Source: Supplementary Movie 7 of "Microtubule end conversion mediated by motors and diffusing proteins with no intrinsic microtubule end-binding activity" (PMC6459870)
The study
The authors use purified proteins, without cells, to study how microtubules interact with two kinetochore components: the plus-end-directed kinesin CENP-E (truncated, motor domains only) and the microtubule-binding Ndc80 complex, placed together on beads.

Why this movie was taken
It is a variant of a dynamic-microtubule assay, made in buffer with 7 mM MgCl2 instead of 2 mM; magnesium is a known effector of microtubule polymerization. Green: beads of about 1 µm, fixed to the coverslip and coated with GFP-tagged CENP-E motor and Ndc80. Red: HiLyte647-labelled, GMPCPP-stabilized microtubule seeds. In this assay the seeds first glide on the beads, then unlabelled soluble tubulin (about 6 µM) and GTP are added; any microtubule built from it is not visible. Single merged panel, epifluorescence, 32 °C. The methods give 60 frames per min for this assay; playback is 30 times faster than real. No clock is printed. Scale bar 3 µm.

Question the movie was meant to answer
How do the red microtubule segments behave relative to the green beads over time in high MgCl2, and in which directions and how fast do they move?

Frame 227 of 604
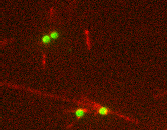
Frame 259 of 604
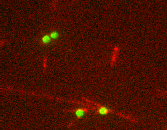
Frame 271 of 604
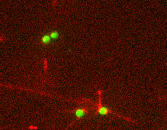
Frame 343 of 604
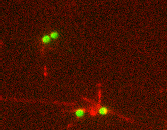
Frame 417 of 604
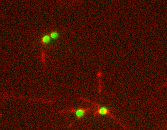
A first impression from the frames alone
A loose microtubule is captured along an existing one, moves inward to the bead, then behaves like a growing attachment. Seen: a new labelled piece overlaps the lower seed for about 10 s, moves about 2 µm toward the beads in some 6 s, stops there, and later recedes with a dark gap opening. CENP-E on a fixed bead should push a microtubule outward, minus end leading, and the inward speed of about 0.3 µm/s exceeds the quoted CENP-E walking speed. Inference: it may diffuse along an unlabelled extension by magnesium-favoured side-by-side attraction, which would be a recruitment route that uses an existing microtubule as a guide. It could instead be a previously unseen bead-held microtubule returning after catastrophe.

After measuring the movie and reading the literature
Floating microtubule moves along another to a bead
In one event, a loose dye-labelled microtubule drifting in solution settled in line with one already held by a protein-coated bead, moved about 4 µm along that line to the bead in about half a minute, and then slowly receded as a growing attachment does; what drove it, and whether the two really touched, was not tested.

This is one event, and the tests that would prove guidance (visible extensions, landing counts, magnesium comparison) cannot be run on these movies.

Labelled seeds held by CENP-E/Ndc80 beads move slowly outward as invisible tubulin adds at the bead, and snap back when it is lost. Below the paired beads something else happens. A defocused cloud crosses the field between frames 257 and 271 and becomes a sharp rod touching the outer end of the lower seed at frame 273: a floating microtubule that landed. A two-template fit follows it over the seed to the bead, 4.0 µm in 26 s, mean 0.15 µm/s and 0.26 µm/s on the last leg, which is what the reader saw. Ten of 13 steps are inward; with the reversed template there is a pause and a jump, so the motion may not be steady. Signal rises from about 4,600 to 7,100-8,100 units and then divides into two pieces, while the seed's two-stripe pattern continues unbroken. The newcomer stopped with its inner end at the bead for about 45 s, then receded at 0.54 µm/min beside the guide's 0.76, and remained when the guide vanished near frame 403.

The cause is untested. Two ordinary retractions here ran five times faster. Bead CENP-E should push outward; the reader's speed argument fails, because CENP-E alone glides at about 0.35 µm/s. Slow diffusion is not excluded. Sideways jitter of the two pieces correlates at about 0.5-0.6, but another tracker gave 0.09, and a microtubule on another bead also correlates with the guide, at -0.34, so shared flow could contribute. The main rival is that the newcomer's own invisible extension touched the bead and shortened, reeling it in. Magnesium attraction is a guess.

It did not repeat in the one comparable movie (Movie 6), and a cloud at frame 169 touched the same seed and left.

The paper does not mention it. Its kymograph classes do not include motion along another microtubule; it reports chance end-binding on Ndc80-only beads. CENP-E sliding of microtubule pairs is known, but with PRC1 and about 15 times slower, and free microtubules did not crosslink without PRC1. What is left as new is a single delivery of a free microtubule, in line with an attached one, into a lasting end-on-like attachment.

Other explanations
1. Floating seed with its own invisible extension, whose end touched the bead on landing and then shortened, reeling the seed in; alignment with the older seed is chance or shared flow. For: explains stopping at the bead and regrowth; 8.8 µm/min is within about 2-fold of the paper's mean backward speed (about 18 µm/min, Fig. 4d, Supp. Fig. 6a). Against: 5 times slower than two retractions in this field; alignment by chance. About 30%.

2. Return of an unseen bead-held microtubule after catastrophe. Against: followed as a cloud crossing the field to the landing site; 0.15 µm/s against 0.78 and 0.74 µm/s for the two measured retractions (77.1 to 22.3 px in 10 s; 51.3 to 20.4 px in 6 s). About 5%.

3. Bead CENP-E gliding. Against: it pushes the minus end outward; inward gliding would carry the seed past the bead, but it stopped on the near side and then moved out. Speed does not exclude it (CENP-E alone about 21 µm/min, 0.35 µm/s, Fig. 1c). About 5%.

4. CENP-E or Ndc80 shed from beads linking the two microtubules. Sub-case of the guided reading; untested.

5. Out-of-focus part of the original seed, or the original seed itself moving in. Against: signal rise and unbroken stripes. Under 3%.

6. Drift, splice or repeat. Excluded: bead positions jitter under 0.01 px; no duplicate frames.

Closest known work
PMC6459870 (source, opened): same assay; chance end-binding of floating microtubules to Ndc80-only beads and gliding/diffusion on beads; no guide microtubule.

PMC10620760 (opened; nearest outside paper): full-length CENP-E slides PRC1-crosslinked antiparallel microtubules at about 10 nm/s; a free microtubule attaches to an immobilized one; without PRC1 free microtubules are not crosslinked. Here: no PRC1, truncated CENP-E on beads, about 15 times faster, delivery to a bead. It speaks against CENP-E alone linking the pair.

Abstract openings only: PMC5992172 (kinesin-14 sliding), PMC11268426 (depletion bundles with kinesin-14), PMC8341456 (multivalent ions bundle filaments), PMC9701229 (kinetochores promote bundling via CENP-E in cells). All share side-by-side association or sliding; none describes delivery into end attachment.

Left as new: a single instance of a free microtubule travelling in line with an attached one to a CENP-E/Ndc80 bead and then persisting as an end-on-like attachment. Seven searches, PMC only.

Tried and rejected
Catastrophe return (cloud track, speed). Focus artefact or same seed (mass, stripes). Exchange of identities, old seed going in (stripes unbroken). Wide-window jitter test: unstable between versions (r=0.63 in a check, 0.09 in a check with outliers of the dim newcomer), replaced by a narrow centroid with controls; the replacement was made after seeing both results. Monte Carlo for diffusion: not decisive. Reader's claim that inward speed exceeds CENP-E walking: rejected from Fig. 1c.

